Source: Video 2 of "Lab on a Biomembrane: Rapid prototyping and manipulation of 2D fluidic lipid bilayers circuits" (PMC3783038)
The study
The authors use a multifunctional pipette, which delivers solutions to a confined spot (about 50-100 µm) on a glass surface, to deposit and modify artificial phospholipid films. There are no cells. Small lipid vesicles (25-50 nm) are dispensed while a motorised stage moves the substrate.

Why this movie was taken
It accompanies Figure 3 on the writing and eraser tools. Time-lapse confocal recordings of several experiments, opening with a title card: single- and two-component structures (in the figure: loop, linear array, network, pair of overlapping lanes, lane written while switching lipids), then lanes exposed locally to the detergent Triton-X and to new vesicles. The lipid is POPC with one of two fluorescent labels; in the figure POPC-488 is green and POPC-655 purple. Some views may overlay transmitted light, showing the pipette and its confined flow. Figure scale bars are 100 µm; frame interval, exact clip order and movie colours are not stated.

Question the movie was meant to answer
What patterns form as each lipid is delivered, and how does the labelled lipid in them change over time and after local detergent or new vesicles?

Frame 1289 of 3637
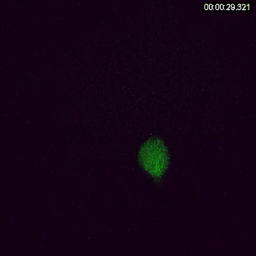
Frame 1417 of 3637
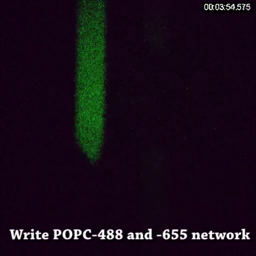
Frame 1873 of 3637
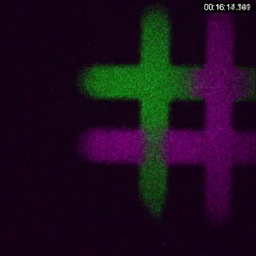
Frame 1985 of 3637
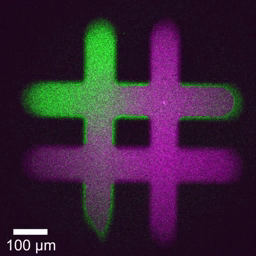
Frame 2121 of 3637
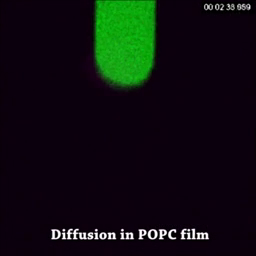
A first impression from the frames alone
The non-mixing POPC-488 rim is missing where a later vesicle stream crossed it. Seen: in the late scaled view (1985) thin POPC-488 rims line the exposed sides of the first POPC-488 lane above and below the POPC-655 crossing. They stop at the crossing, so the two short rim segments that should span its mouths are absent. By 1873 POPC-655 was already entering from both sides there, and by 1963 the zone was mixed. Inference: the second vesicle stream joined the isolated rim lipid to the fluid core, or displaced it. If joined, the rim is more likely poorly connected patches or unruptured vesicles than lipid permanently held by the glass. The notes describe the rim but do not use its absence at the crossing as a test of its cause. Alternatives are rim lipid washed away by flow, or a rim that was never formed there.

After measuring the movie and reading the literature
Second lipid stream erases the first lane's edge
Lipid lanes written on glass keep a thin edge stripe that does not mix with the rest, but where a second stream of lipid vesicles later crossed a lane the stripe is gone and the two lanes mix, probably because the new vesicles filled the gaps between isolated edge patches.

First, what is missing: no buffer-only pass, unlabelled-vesicle pass or bleaching was done at a crossing, so the cause and the fate of the rim lipid are not tested here.

The observation is real. When a vesicle stream writes a lane, its outermost strip receives fewer vesicles. In this network that strip of the POPC-488 lanes stays green while the interior mixes with POPC-655. Where the later POPC-655 lane crosses the first POPC-488 lane the strip is gone: margin over core is 1.02 there, against 1.54 and 1.66 above and below. Published Fig. 3c shows the same, and Fig. S10, a separate crossing, shows green rims ending at both mouths. That makes 2 of 2 crossings of an older 488 lane, one measured and one judged by eye. Registered frames show the margin before the stream arrives. Relative to exposed margin in the same frames it falls from 0.80 and 0.75 to 0.40 and 0.20 during the pass, ahead of the core, 0.79 to 0.70.

Other evidence is weaker. In the overlapping-lanes clip the covered edge leaves no step, but my outline measure hardly detects the exposed rim either. The horizontal 488 lane also lacks a rim over the older 655 lane, probably because little lipid deposits on existing film. The other three videos contain no such crossing.

The explanation is largely the authors' own. Fig. S11 attributes a 5 µm unconnected edge to sparse lipid patches, Fig. S5 gives the fall in vesicle supply, Fig. S18 shows mobility appearing stepwise with deposition time, and Fig. S10 describes crossed lanes becoming connected. A second stream completing a half-finished margin follows directly. I did not find the vanishing rim remarked on; it fits poorly connected patches better than permanent pinning by glass.

Whether the original rim lipid joined the film or was displaced stays open. No outward green spread was visible early, which counts against simple joining, but transfer from ATTO-488 to ATTO-655 dims green on mixing. Rims just outside the stream survive, which argues only indirectly against washing.

One detail goes further. All 4 rim ends lie 7-11 µm outside the 655 lane's half-maximum, beyond the part of that lane open to diffusing green lipid. Two insufficient doses may add up; this rests on one rescaled still at 3 µm per pixel.

Verdict: a real observation with a sound, incompletely tested reading, largely contained in the source paper and supplement.

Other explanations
1. WASH-OFF OR DISPLACEMENT, then replacement by new film (about 18%). For: the margin fell during the pass with no visible outward 488 spread; connection of the lanes does not exclude it. Against: rims just outside the stream survive (4 of 4 ends), though that they felt similar flow is inference; the authors call lipid loss from a film negligible, but the rim is not a film. Untested: buffer control.

2. ENERGY-TRANSFER QUENCHING ALONE (about 5%). For: the authors report strong 488 loss on mixing with 655. Against: it needs nanometre mixing, which implies joining (established knowledge). It probably adds to the early drop.

3. RIM NEVER FORMED THERE (below 3% for the first 488 lane). Against: margin continuous beforehand. For the horizontal 488 lane, written over older 655, it is the likely reason, since POPC is not overwritten; that rim loss is not counted.

4. DISPLAY SCALING OR COMPRESSION (below 3%). Red-channel ringing at lane edges exists, but Fig. 3c and Fig. S10 show the same gaps.

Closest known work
PMC3783038 (source; opened with supplement): same edge, same cause, same threshold, and an unremarked picture of the same gap in Figs 3c and S10. Left as new: only the explicit remark that the rim goes where a second stream crosses. PMC9097520 (opened at selected passages): nearest other paper; polymer patches, unlike lipid ones, fail to join without heating, and backfilling with small vesicles failed. It does not treat a low-dose lipid rim repaired by a second stream. PMC6572014 (listing only, not opened): polymer-pen writing of lipids. Seven searches listed no paper on such repair; they cover open-access titles and abstracts only.

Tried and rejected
Early outward 488 spread as a test of joining: none seen, against a naive joining reading, but energy transfer makes it inconclusive. Overlap clip: no step at the covered edge, but the outline measure barely detects the exposed rim (1.20 in one sector, mostly 0.84-1.06; the registered outline also sat inside the true edge), so it is not counted. Horizontal 488 rim loss over older 655: not counted, since POPC does not deposit on POPC. Mass balance not attempted (gain changes, energy transfer). Videos 1, 3 and 4: no crossing found. Overlap rows y=185-193 lay outside the patch.

